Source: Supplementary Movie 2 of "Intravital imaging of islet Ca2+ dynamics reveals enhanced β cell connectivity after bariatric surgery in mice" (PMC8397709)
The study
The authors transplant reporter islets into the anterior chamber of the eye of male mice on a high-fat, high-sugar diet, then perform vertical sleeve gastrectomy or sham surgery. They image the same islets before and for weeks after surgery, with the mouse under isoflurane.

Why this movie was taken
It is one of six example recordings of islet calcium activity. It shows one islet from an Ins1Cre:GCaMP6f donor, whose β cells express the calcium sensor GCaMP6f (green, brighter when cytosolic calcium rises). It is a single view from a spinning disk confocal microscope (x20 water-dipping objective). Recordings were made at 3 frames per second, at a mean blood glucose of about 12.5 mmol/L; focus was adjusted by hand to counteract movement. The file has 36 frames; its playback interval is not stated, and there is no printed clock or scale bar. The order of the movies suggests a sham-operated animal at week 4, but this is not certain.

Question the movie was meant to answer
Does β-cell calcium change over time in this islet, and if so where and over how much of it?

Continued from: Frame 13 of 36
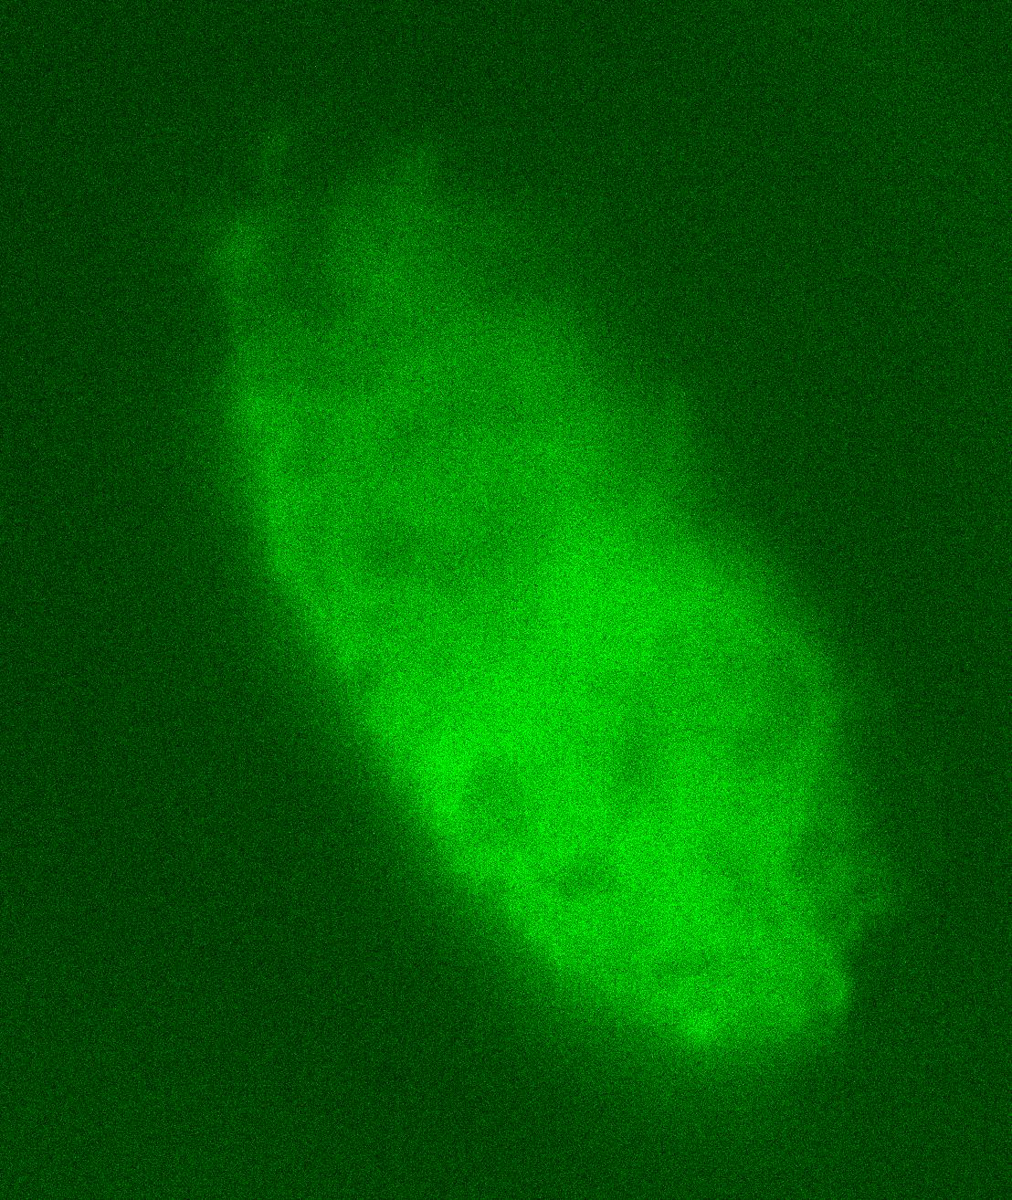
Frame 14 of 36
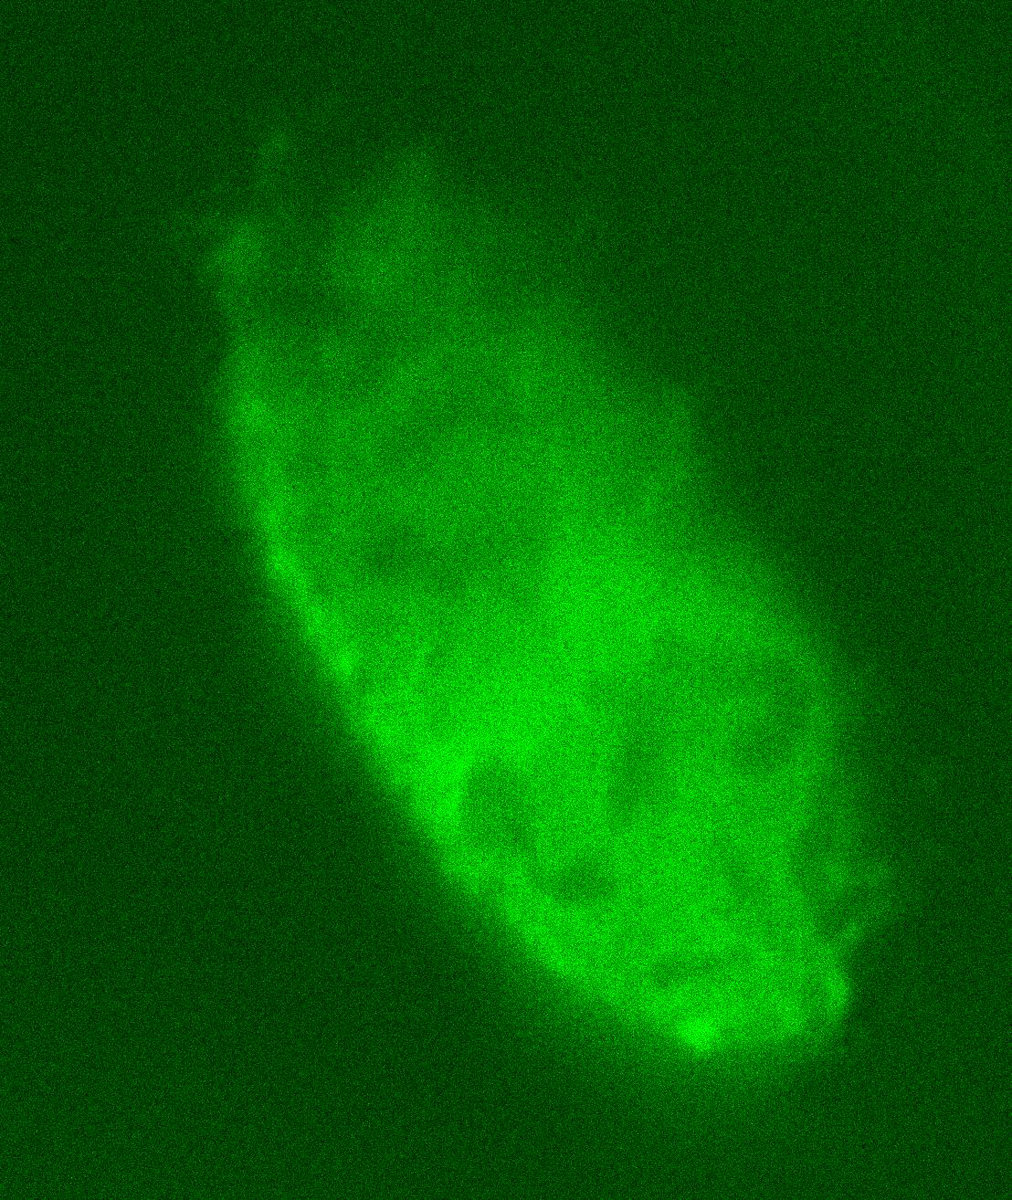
Β cells in the lower half and middle of the islet hold raised calcium, now with the tissue back in focus. The vessel-like gaps, the margin and the bright cell at the lower pole all sharpen together, as they did after the earlier focus slip, yet GCaMP6f across the broad interior stays about 70% above its starting level. A gain that survives both the loss and the return of focus is hard to blame on depth, so a regional calcium rise is now well supported. It looks more like a plateau than a brief spike, probably because coupled β cells stay depolarised and calcium channels keep admitting calcium.

The upper third stays near its earlier level, leaving a fairly steep border near mid-islet; no front crosses it. Those cells may be less excitable or less well coupled. The thin line of cells along the upper flank sharpens as the margin does, but it is also brighter than in the sharp frames before the rise, so some of these flank cells may share the response; edge movement makes that uncertain.

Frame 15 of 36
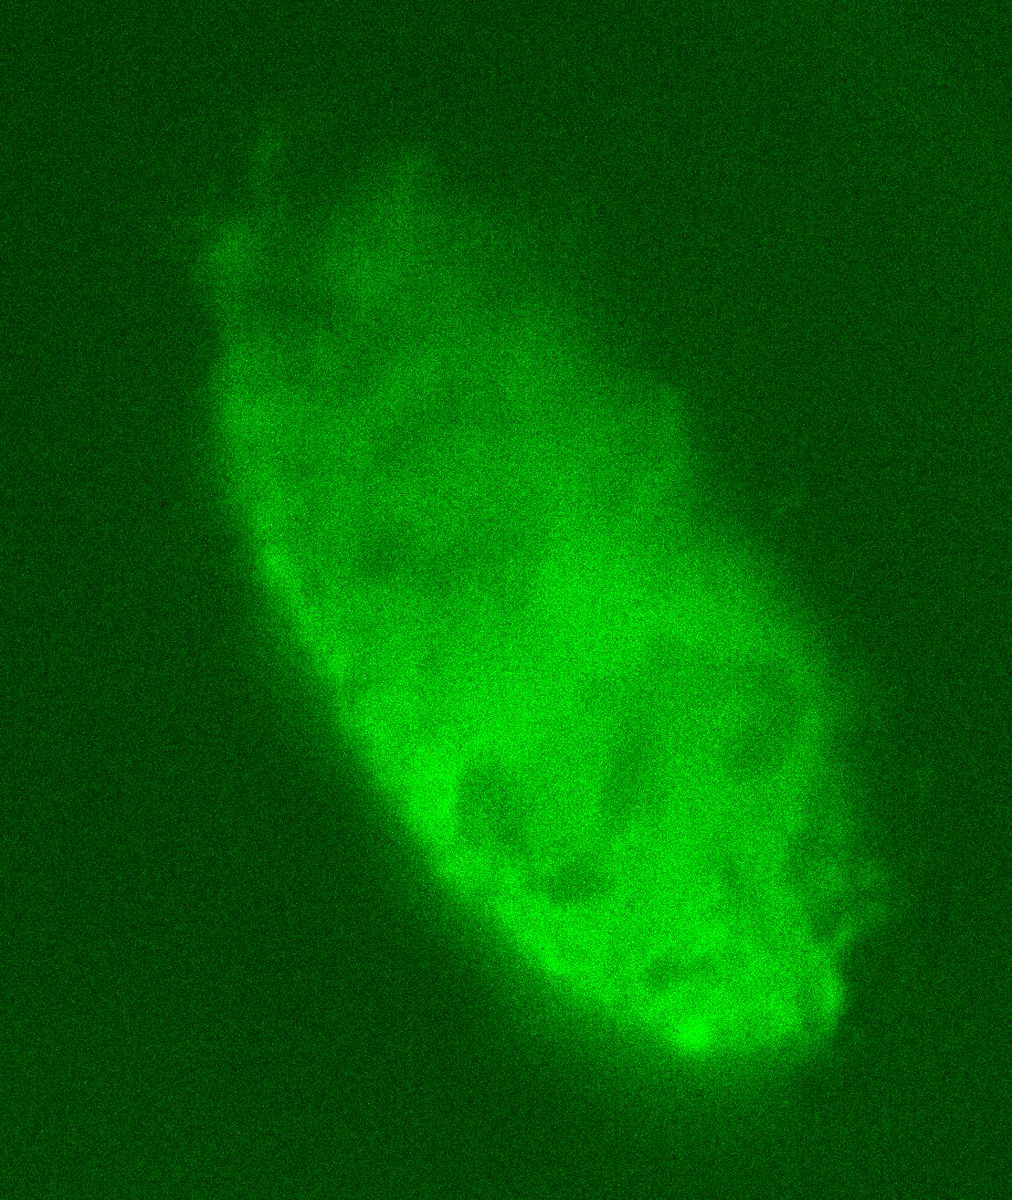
Β cells at the lower end of the islet and along its adjoining flank appear to raise their calcium a little further, while those at mid-islet roughly hold their level. GCaMP6f brightens modestly around the lower-pole cell and in the band of tissue between the lowest gaps and the margin. The vessel-like gaps stay dim and in place, and the line of cells along the upper flank softens slightly, so general sharpening does not explain the gain. The whole islet shifts sideways a little, however, and a small tilt could still favour the lower end.

The upper half stays dimmer and shows no clear rise, so any calcium response remains regional, with no front advancing into it. The coupled lower β cells are probably still depolarised and admitting calcium, with the plateau not yet declining. The poleward gain follows an apparent mid-islet gain at frame 13, but that frame was out of focus, so the order does not establish a wave.

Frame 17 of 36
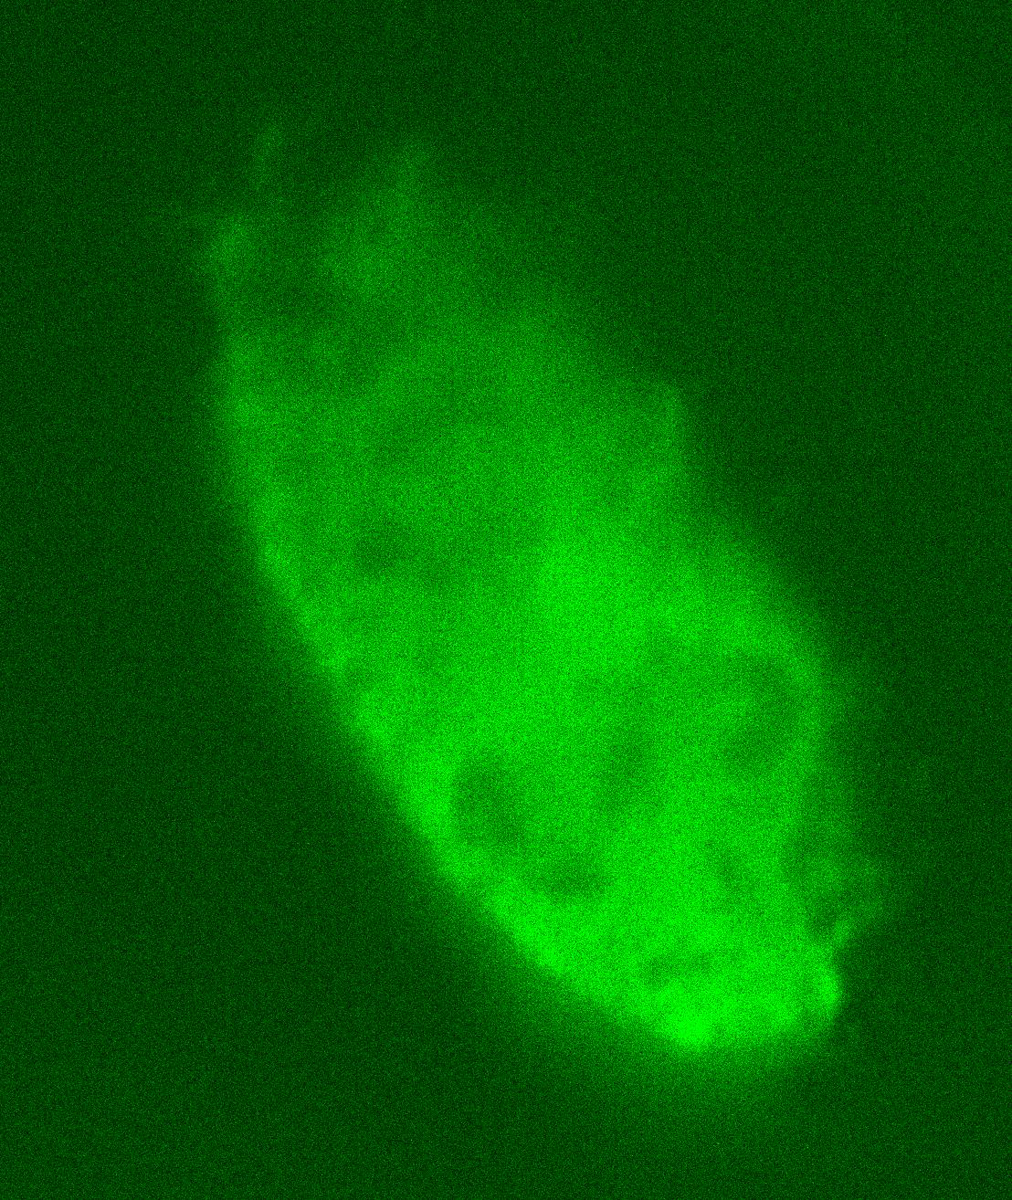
Β cells in the middle and lower islet stay on their raised calcium plateau, with only small changes within it. At frame 17 GCaMP6f steps up across the whole islet, but the empty space around it brightens too, so much of that step is a change in illumination or detection and not calcium. The part that remains is small at mid-islet and clearest near the lower pole, where the cells now stand at nearly twice their starting level. Calcium may therefore still be building in the lower cells while mid-islet cells have levelled off, as could happen if the lower cells are more strongly driven; that cause is a guess, and the frames cannot resolve electrical bursts.

The response keeps its territory. The upper third changes little and no front advances. The elongated central gap partly fills while fine processes at the upper pole sharpen, so a slight tilt or depth change could also contribute to the gain near the lower pole.

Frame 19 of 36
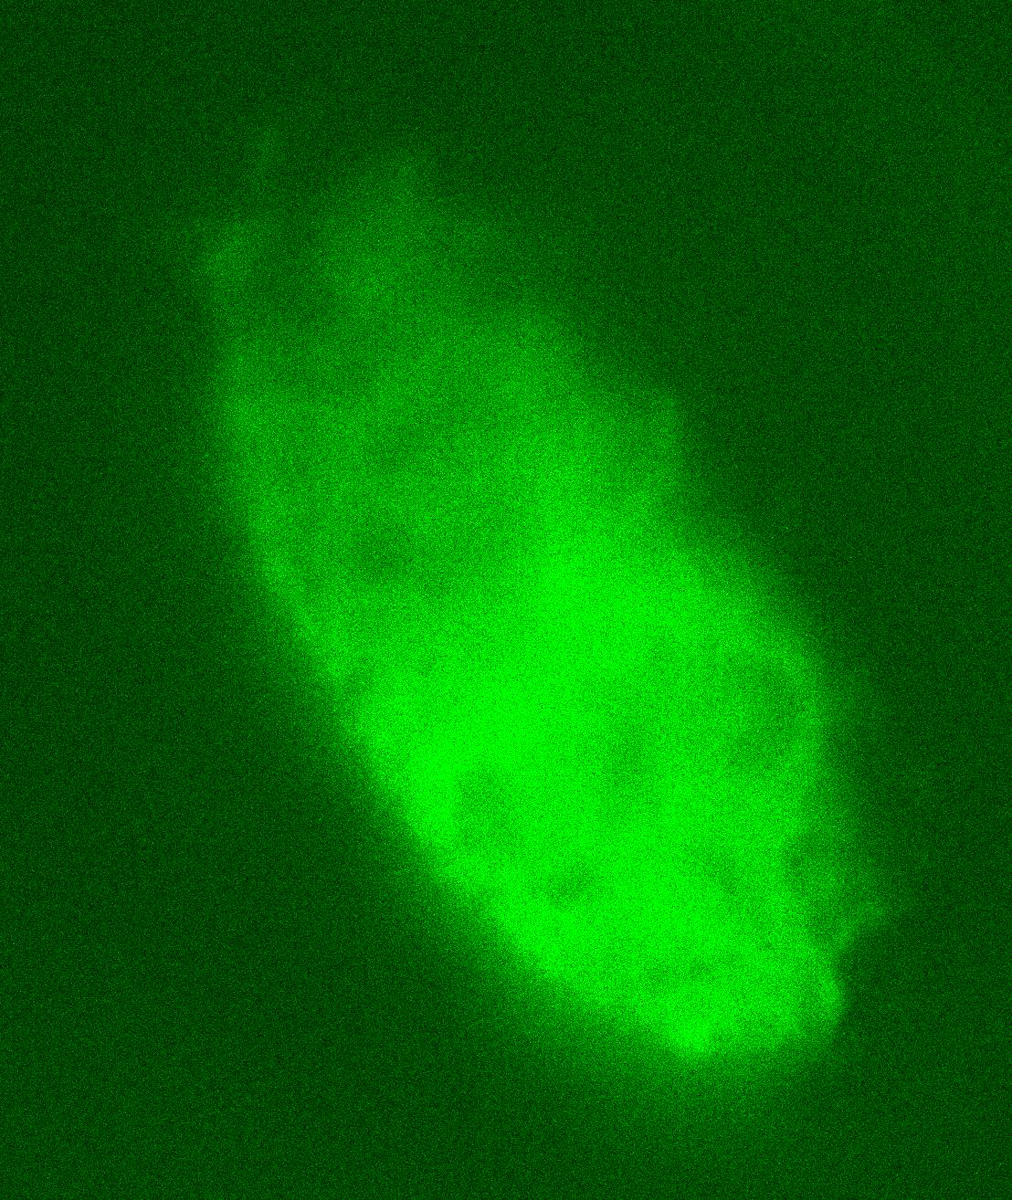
Β cells in the middle and lower islet may already be easing off their plateau at frame 18, then light up abruptly at frame 19. GCaMP6f looks nearly unchanged at frame 18, but the whole field, including the empty space around the islet, has brightened, which probably hides a small fall in the cells. At frame 19 the broad mid-islet band and the cells beside the largest gap reach about twice their starting level, the brightest point so far, while the lower-pole cells change little.

This jump cannot all be read as calcium. The gaps fill in and the margin softens in the same frame, more than in the earlier slips, and the sensor-free gaps gain as much as or more than the β cells beside them, as expected if light from β cells at another depth is added. A brief extra pulse of calcium entry in the coupled cells could still contribute.

The active territory keeps its border near mid-islet. The upper third brightens only slightly, probably from blur, so the response remains regional, with no leading cell or front.

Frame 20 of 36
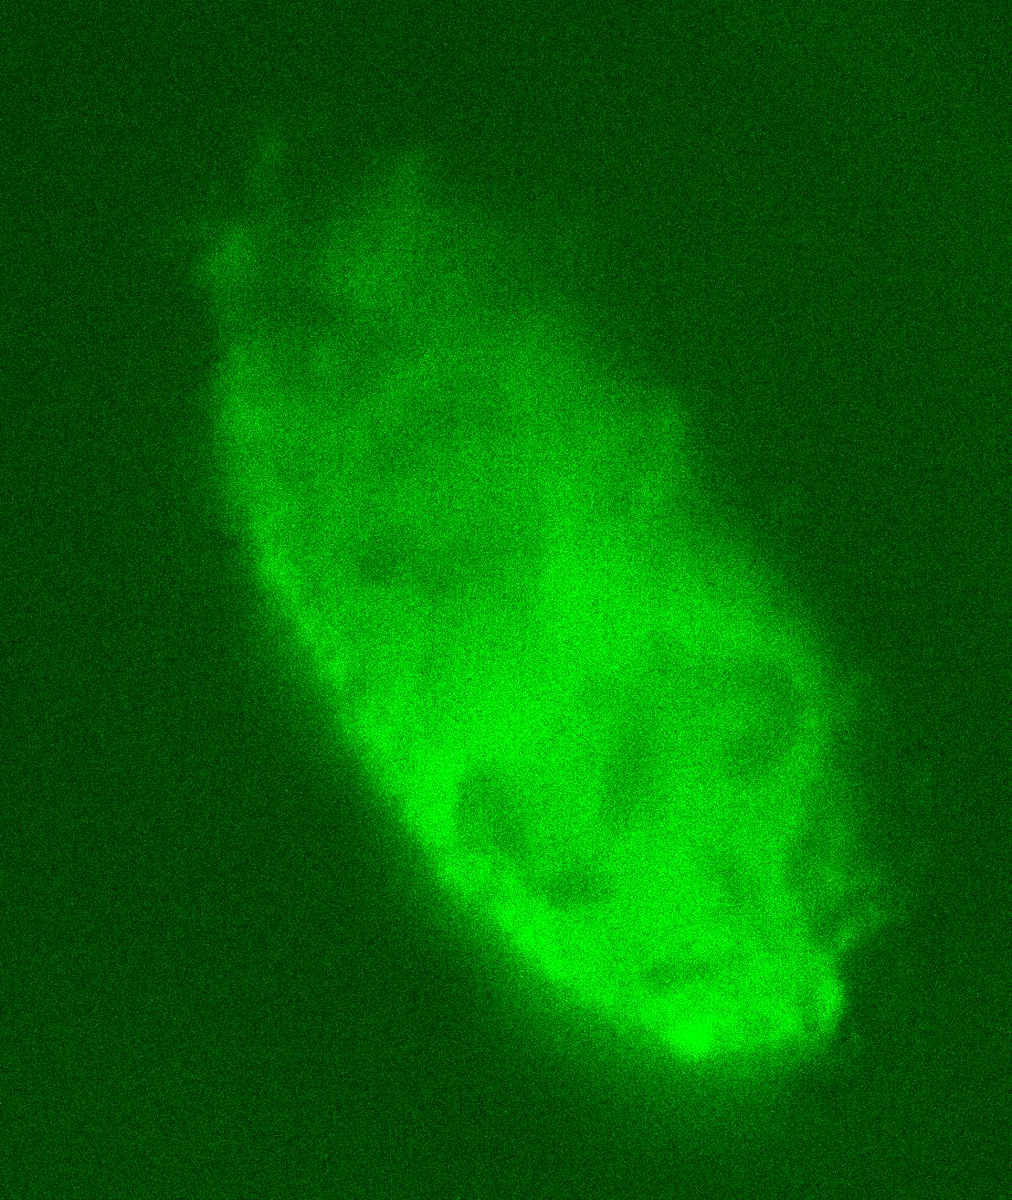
The β cells at mid-islet lose much of the gain they showed one frame earlier, but stay well on the raised calcium plateau. GCaMP6f falls across the broad mid-islet band and around the largest gaps just as those gaps, the flank margin and the bright lower-pole cell sharpen. A jump that comes with a loss of focus and recedes as focus returns was largely light from β cells at another depth. A brief calcium pulse that coincided with the slip remains possible, and the interior is still slightly brighter than before it, but focus has not fully recovered either.

The middle of the islet remains about 70–75% and the lower pole about 90% above the starting level, so the coupled cells there are probably still depolarised and admitting calcium. The upper third stays near its starting level, and no front crosses the islet.

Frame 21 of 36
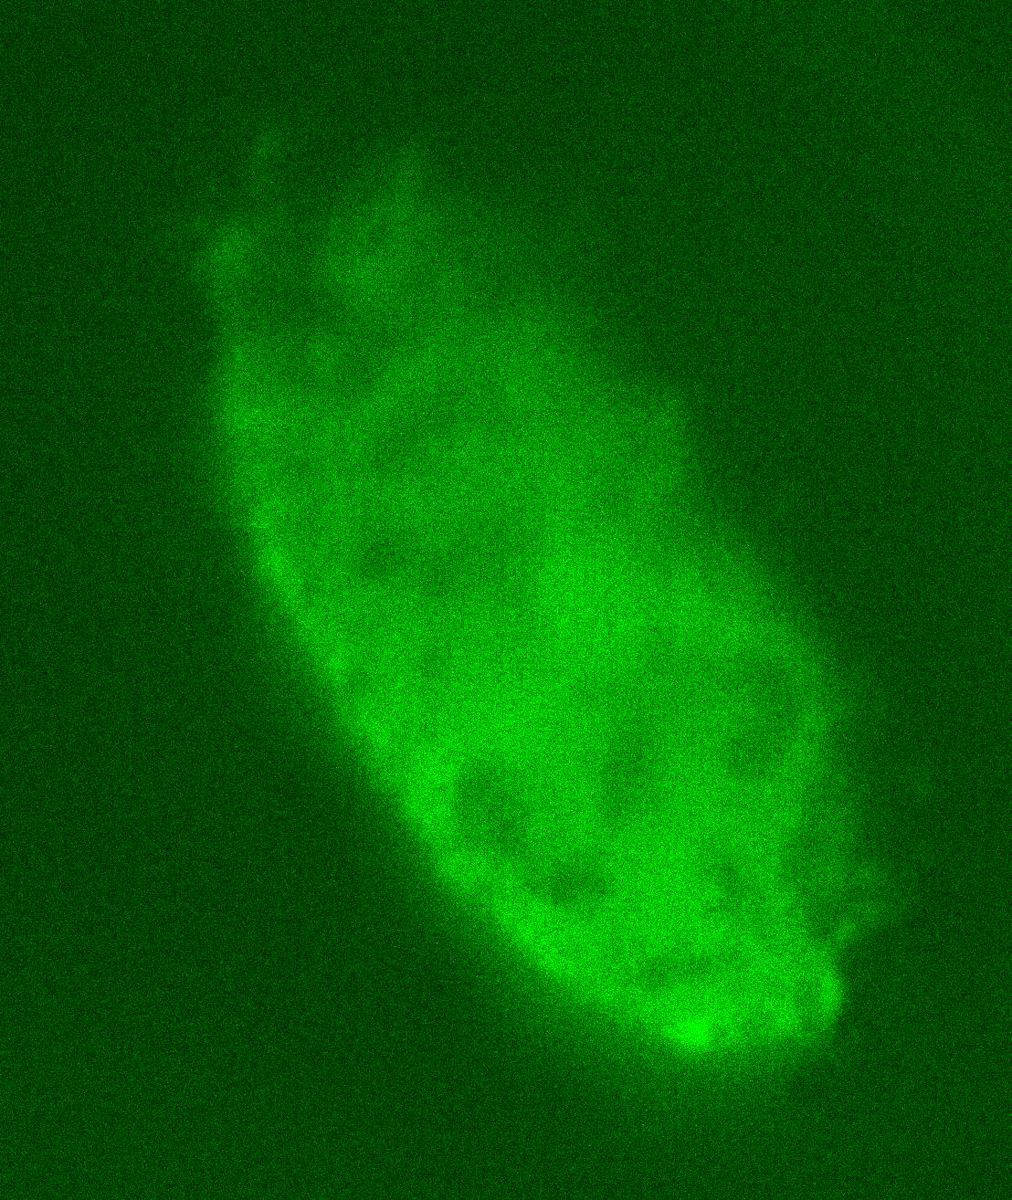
Β cells in the middle and lower islet now lower their calcium together. GCaMP6f falls from about 75% to about 50% above its starting level across the broad interior, the flank band and the tissue around the gaps, the same territory that brightened from frame 10. The gaps, margin and lower-pole cell keep their positions and stay sharp, so loss of focus does not explain the drop. The whole field dims slightly, including the upper islet and the empty space around it, which exaggerates the fall a little, but the responsive cells lose far more than that.

That the same region rises and then falls supports a regional calcium response that is now subsiding. The coupled cells are probably repolarising, so that calcium channels close while pumps return calcium to the ER and out of the cell. The fall is broad, with no front resolved. Part of the mid-islet loss at frame 20 may have been the start of this decline.

